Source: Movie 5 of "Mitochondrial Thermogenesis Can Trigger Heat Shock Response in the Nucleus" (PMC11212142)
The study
The authors work with cultured mammalian cells and ask whether heat produced by mitochondria affects other parts of the cell. They use FCCP, a protonophore that carries protons into the mitochondrial matrix and uncouples respiration, and they follow heat shock factor 1 (HSF1), a heat-sensitive nuclear factor that regulates expression of heat shock proteins.

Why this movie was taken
It is the untreated first part of a three-part live recording of HEK293T cells; the next two movies continue it in FCCP-treated medium and then in normal medium again. Here the cells are in normal growth medium only, with no FCCP. All cells filmed come from a line stably expressing HSF1 fused to EGFP (green), so green shows where HSF1 is and how much there is. Single-panel, real-time confocal fluorescence imaging; the paper gives 37 °C for its real-time recordings of this kind. The printed clock runs from 0 to 29 min over 24 frames. Scale bar 50 µm.

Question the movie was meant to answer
How is HSF1-EGFP distributed in HEK293T cells in normal medium, and does its distribution or brightness change over about 30 min?

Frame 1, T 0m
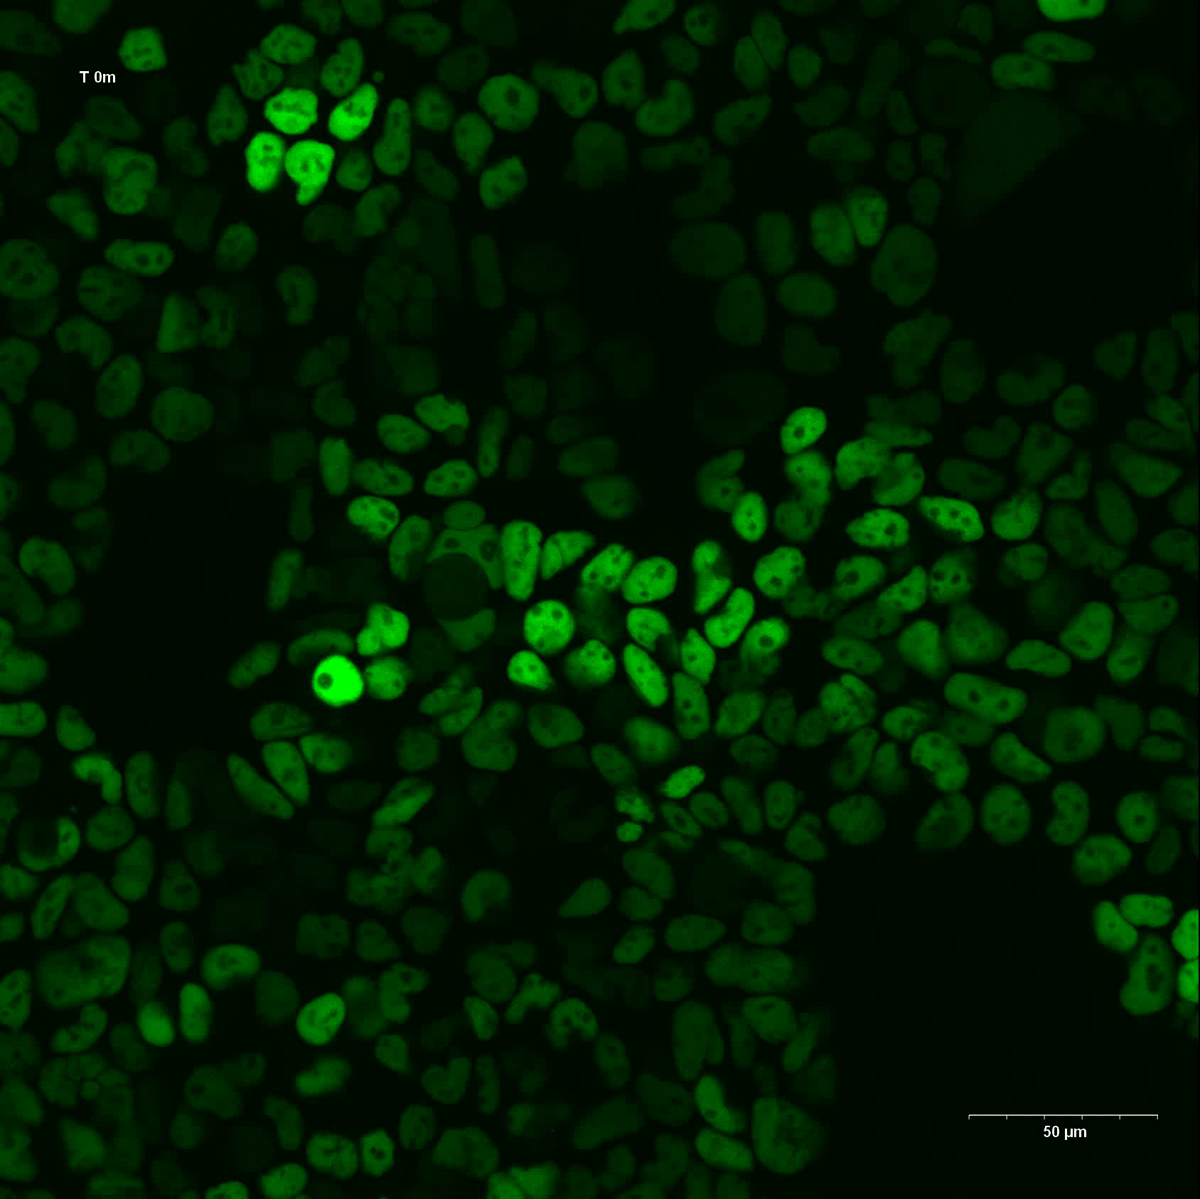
HSF1 in these HEK293T cells appears to be in its resting arrangement: already nuclear, but spread through the nucleoplasm rather than gathered at particular sites. HSF1-EGFP fills nearly every visible nucleus and is scarcely detectable in the cytoplasm. The round gaps within nuclei are most likely nucleoli, from which the protein is largely excluded.

In other work, unstressed HSF1 is mostly monomeric and restrained by chaperones such as HSP70 and HSP90; in living HeLa cells it diffuses as a complex of several hundred kilodaltons, as that would predict (PMC3704536). Heat or misfolded protein draws those chaperones away, so HSF1 trimerises, binds heat shock elements and drives chaperone genes; in many human cells it also condenses into nuclear stress bodies. I see no obvious bright foci of that kind here, although diffuse fluorescence cannot reveal whether HSF1 is monomeric or bound to DNA.

Neighbouring nuclei differ severalfold in brightness, probably through unequal transgene expression, with focal depth contributing. A very bright, rounded cell, two signal-bearing cells indented by dark round bodies (a large one in the middle of the layer, a smaller one at the left margin) and a few fragment-like pieces may be unhealthy, so they are poor guides to the population.

Respiring mitochondria, unlabelled here, normally couple proton flow to ATP synthesis while losing some energy as heat. FCCP will later uncouple them; this untreated recording tests whether HSF1 stays steady beforehand.

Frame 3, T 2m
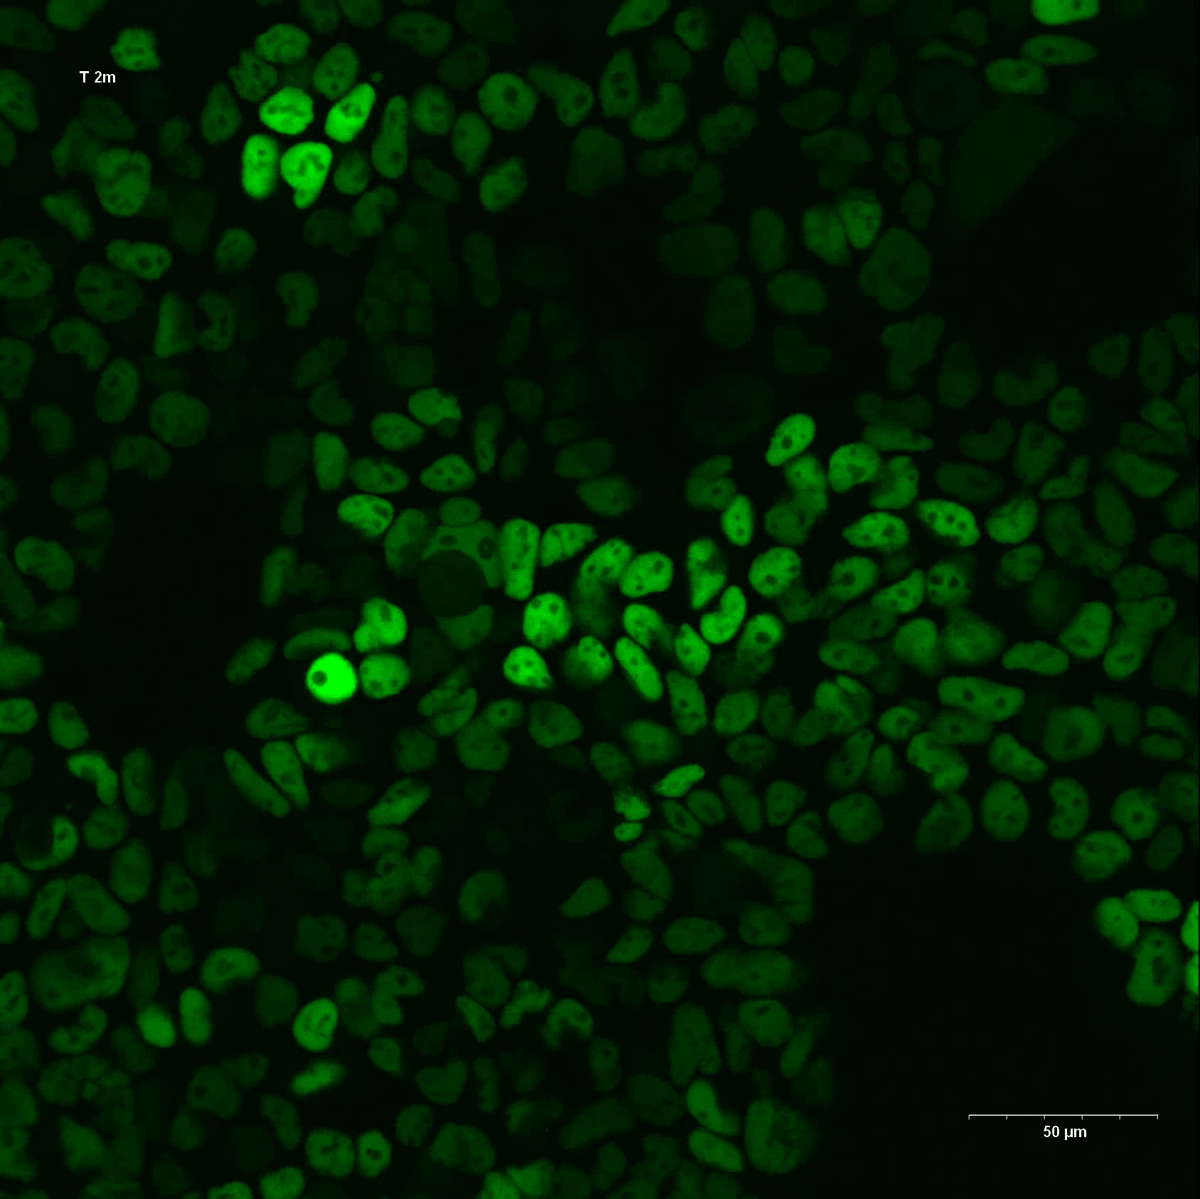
HSF1 holds its resting pattern through these first two minutes: HSF1-EGFP stays spread through the nucleoplasm, the nucleolar gaps persist, and there is no evident build-up in the cytoplasm or gathering into foci. This supports a quiet baseline, although two minutes is short and a diffuse signal could still hide early changes in HSF1's binding partners.

A few nuclei beside the very bright rounded cell look somewhat larger and brighter, with sharper nucleoli. Their neighbours do not change in the same way, so these nuclei have probably moved into the optical section; new HSF1-EGFP would hardly be made and become fluorescent this fast.

The cell layer itself moves. Many nuclei shift by about 1–3 µm, but those around the lower-right gap barely move or go the other way, so stage drift alone does not explain it. HEK293T cells attach weakly, and cells pulling on one another probably contribute, though settling of the culture is also possible.

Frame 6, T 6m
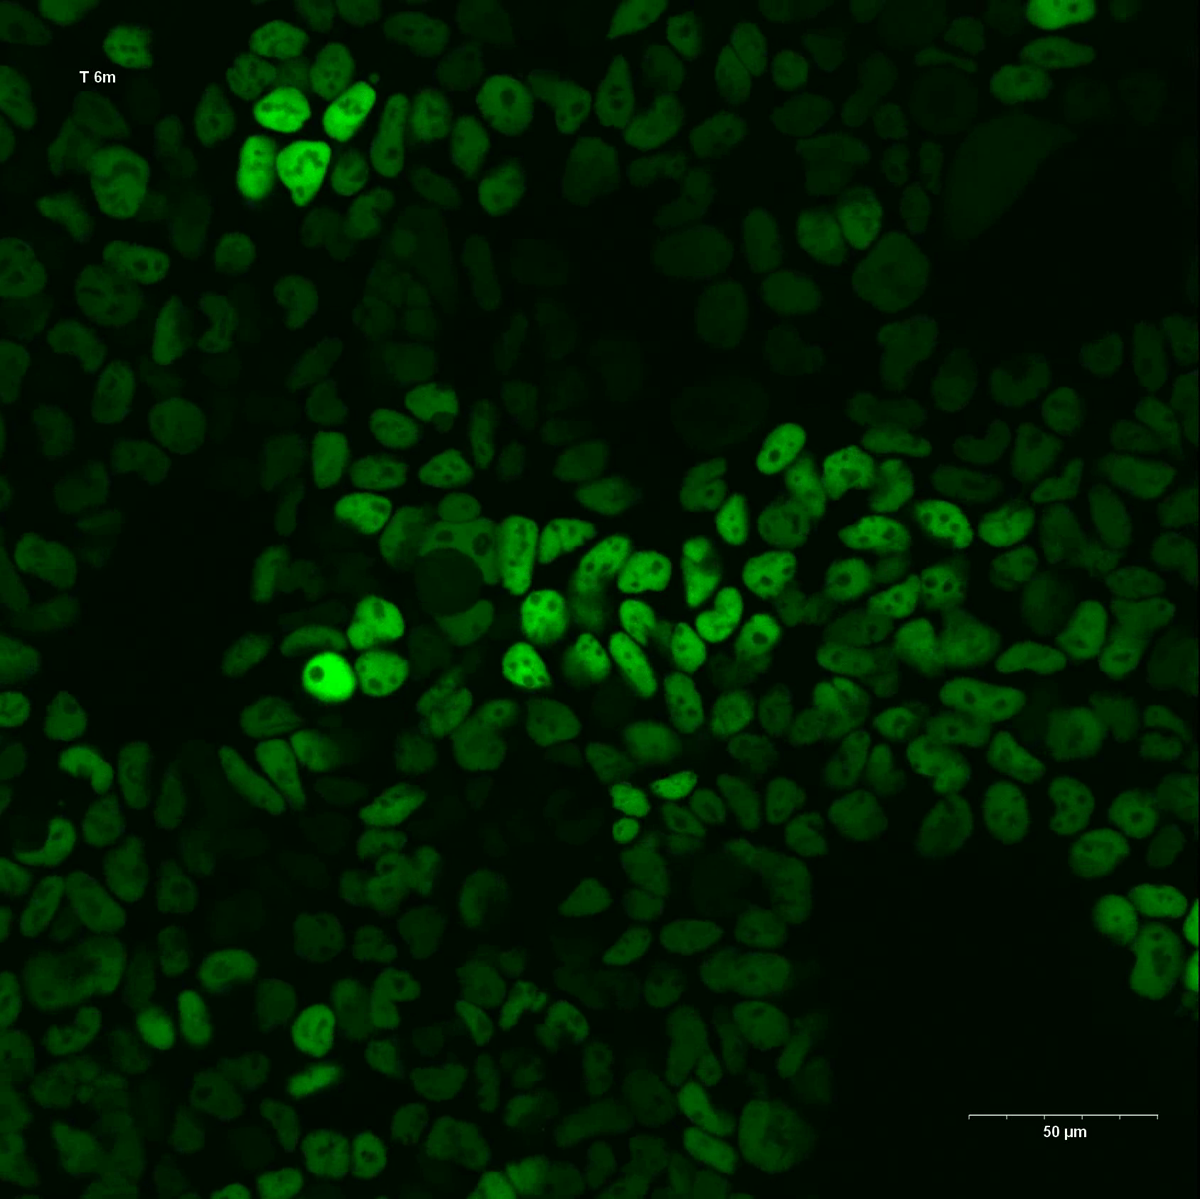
HSF1 remains in its resting arrangement through six minutes. HSF1-EGFP still fills the nucleoplasm around clear nucleoli, with no new foci and no visible build-up in the cytoplasm. The absence of foci is only weak evidence so far: when this same field is later given FCCP, foci become numerous only after about 8–10 minutes, so a stress starting at 0 min might not show yet.

Most nuclei, dim and bright alike, have lost about 4% of their signal. A loss shared in proportion, without gain in the cytoplasm, points to bleaching or to the layer settling through the optical section rather than to HSF1 leaving the nucleus.

The cells keep shifting within the layer. One bright nucleus on the upper edge of the central band moves about 4 µm, more than twice as far as most nearby nuclei, while nuclei along the upper margin of the lower-right gap move less than 1 µm. This supports local pulling between cells or migration.

At the left margin, the nucleus that curved around a dark round body is filling out, as that body shrinks, moves away or passes out of focus. Of the fragment-like pieces, one that looked ragged and speckled becomes smoother and more compact. It may be rounding up, or a different level of it may now be in focus; this alone does not establish cell death.

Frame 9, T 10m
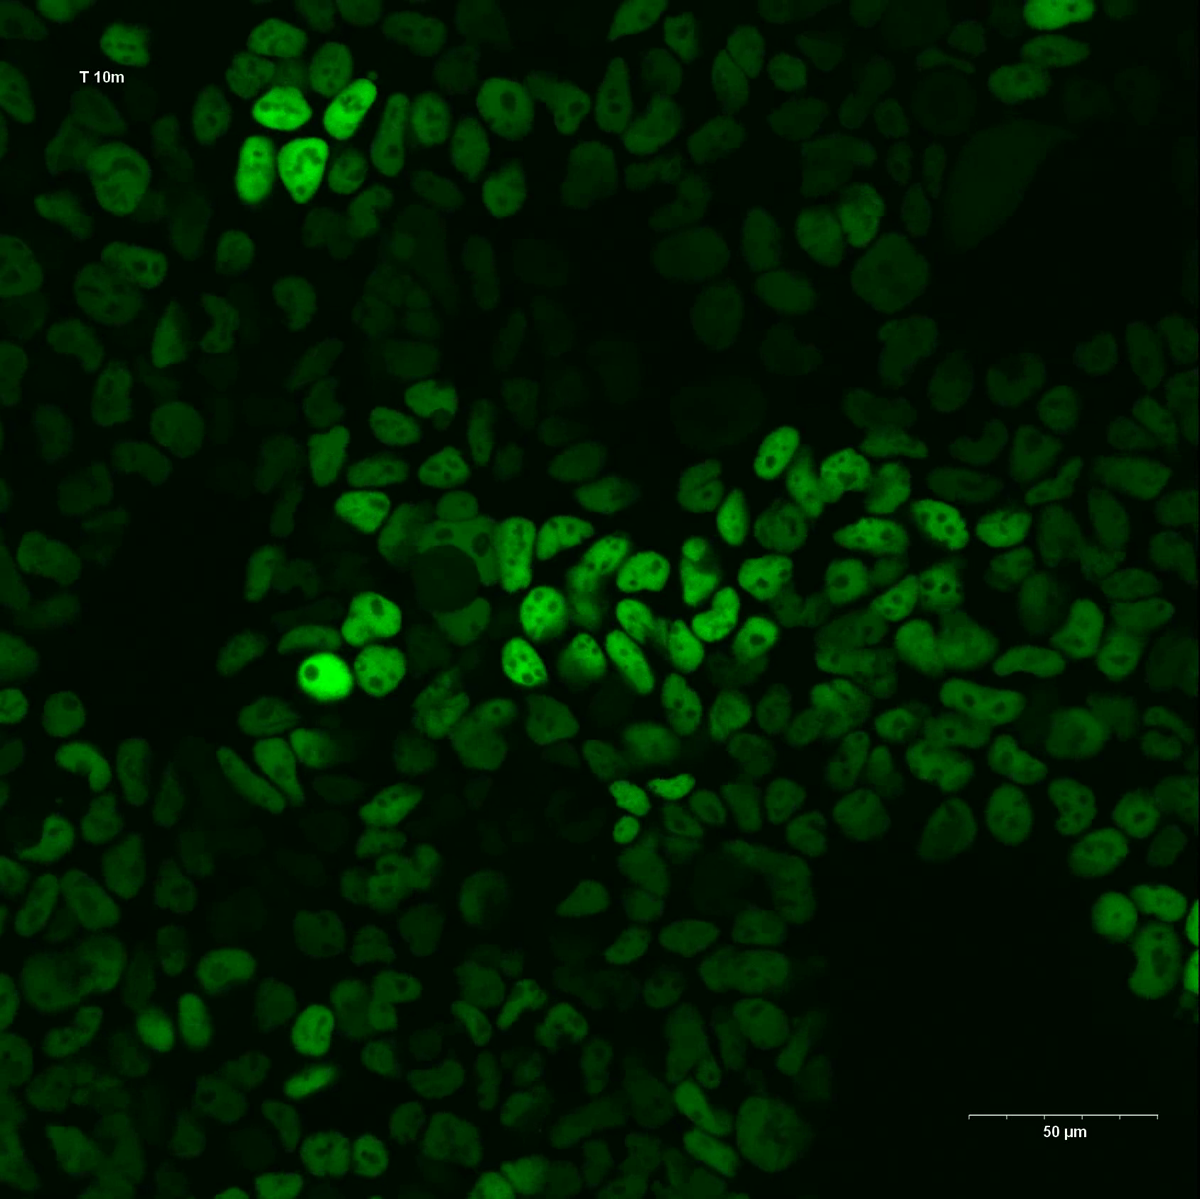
HSF1 stays in its resting distribution through ten minutes, with no sign that the cells are mounting a heat-shock response. HSF1-EGFP remains nuclear and diffuse outside the nucleoli and forms no new foci. In other cells, HSF1 shuttles between nucleus and cytoplasm, so this steady picture could hide continuous exchange in which import and export balance.

Nuclei continue to dim slightly, to about 6–7% below the start, by similar fractions in dim and bright cells. Bleaching and slow settling of the layer are the likeliest causes. A change in HSF1 level of that size would therefore be hard to recognise.

Several nuclei in the bright central band now show more, or sharper, nucleolar gaps. They have probably tilted or shifted slightly through the optical section, rather than reorganised their nucleoli. The once crescent-shaped nucleus at the left margin continues to fill out.

The cells still shift, mostly by about 1 µm or less. The bright nucleus on the band's upper edge moves about 2 µm inward while its neighbours move about 0.5–1 µm, again favouring local movement. The fragment-like pieces break up no further, so they add no evidence of active cell death.

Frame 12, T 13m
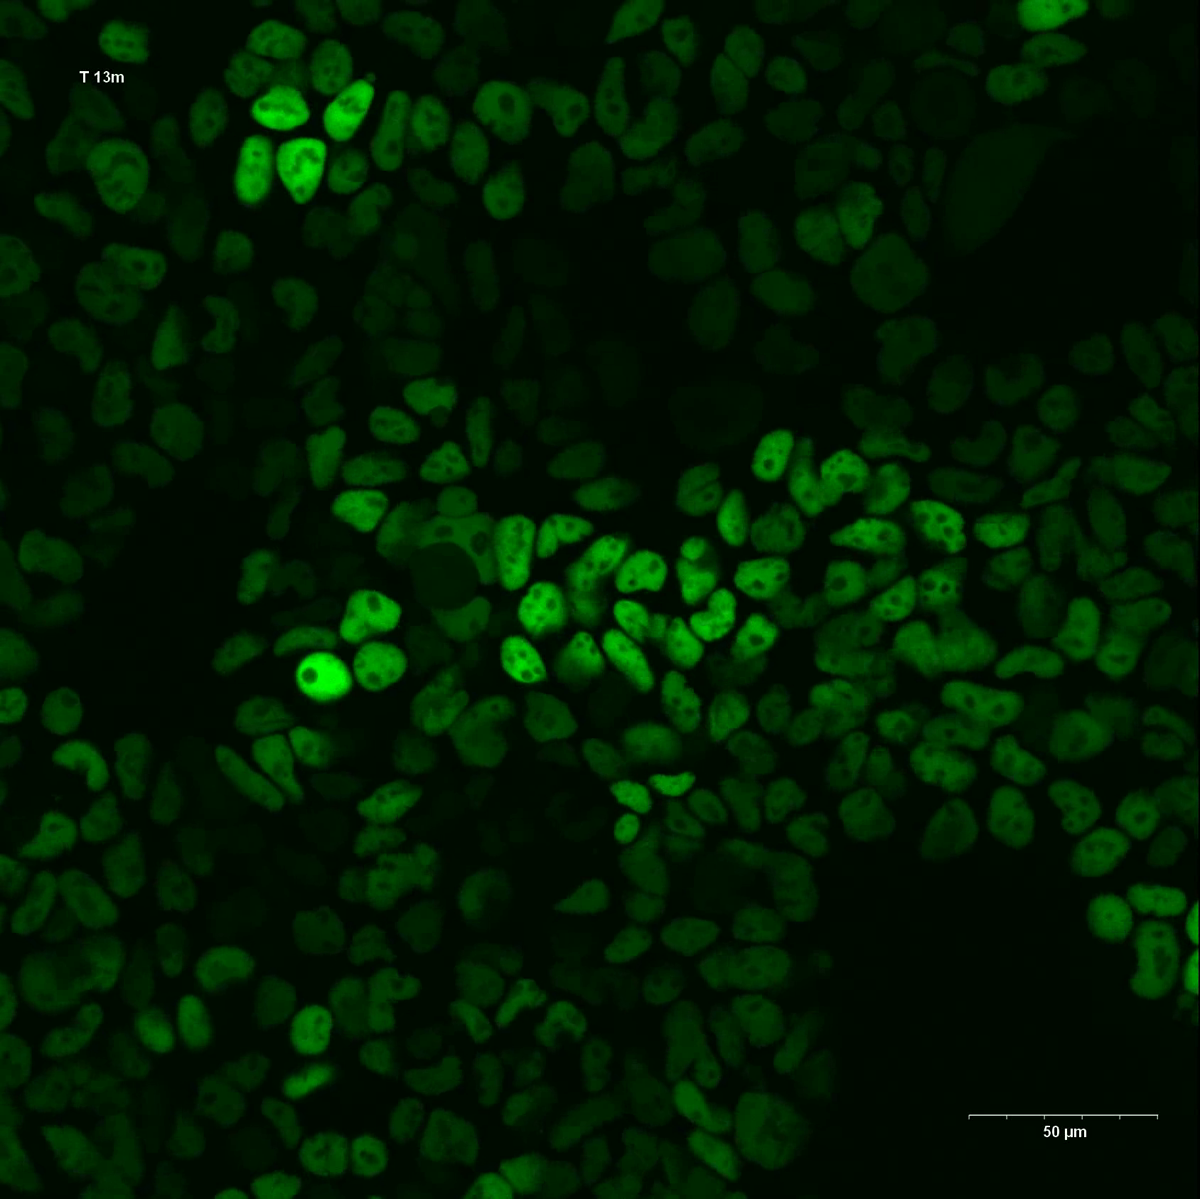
HSF1 keeps its resting distribution through thirteen minutes, so the cells still show no heat-shock-like response. HSF1-EGFP stays diffuse in the nucleoplasm around the nucleoli, without new foci or cytoplasmic build-up. By a comparable time in FCCP, nuclei of this same field already hold many foci, so their absence here now carries real weight. The nuclei are roughly 7–9% dimmer than at the start, still in proportion, so brightness alone cannot separate HSF1 turnover from bleaching or focus. Its location is the more sensitive short-term readout, and that is unchanged.

The left-margin nucleus that had been bent around a dark round body is now almost full in outline. This was gradual and in one direction since the start, so the body may have shrunk or moved off and let the nucleus relax, although a slow focal shift would look similar. A few other nuclei show smaller nucleolar gaps, which fits tilting.

Most nuclei move by about 0.5 µm, but those along the upper margin of the lower-right gap move up to about 1 µm, opposite to part of the small group across it. Beside the bright nucleus on the band's upper edge, its elongated neighbour begins to show a faint, blurred tip. The fragment-like pieces barely change.

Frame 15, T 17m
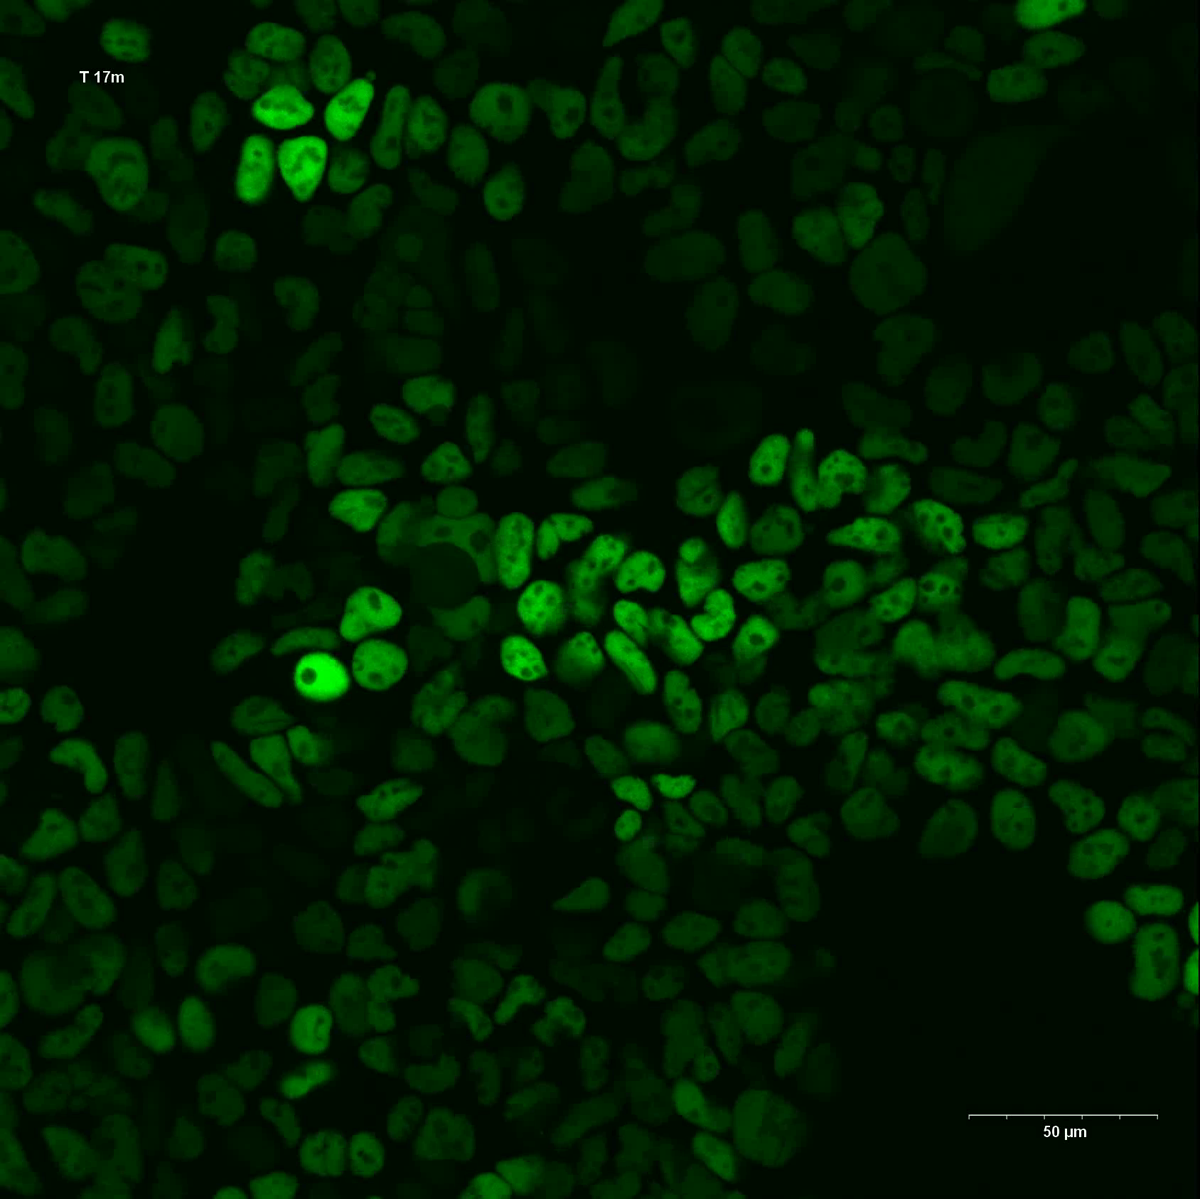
HSF1 remains in its resting distribution through seventeen minutes. HSF1-EGFP stays diffuse in the nucleoplasm around the nucleoli, without new foci or cytoplasmic build-up; the slight shared dimming goes on more slowly. Dim and bright nuclei alike keep this pattern, so within the range seen here a higher HSF1 level alone does not make it gather. Chaperone capacity is probably enough to restrain even the extra HSF1, although the very bright rounded cell is too intense to judge. With mitochondria presumably still coupled, nothing indicates a strong heat-shock response.

On the band's upper edge, the elongated nucleus pushes its free tip outward by about 3 µm and the tip sharpens, while the bright nucleus beside it moves about 1.5 µm the other way. Nuclei sliding past each other like this fit local crowding and migration, though part of the lengthening may be the tip coming into focus. In the band, one partly blurred nucleus gradually fills out and shows a clearer nucleolar gap, most likely as it moves into the optical section.

In the crowded lower-left region, a bright elongated HSF1-EGFP body begins to narrow in the middle. The fragment-like pieces barely change.

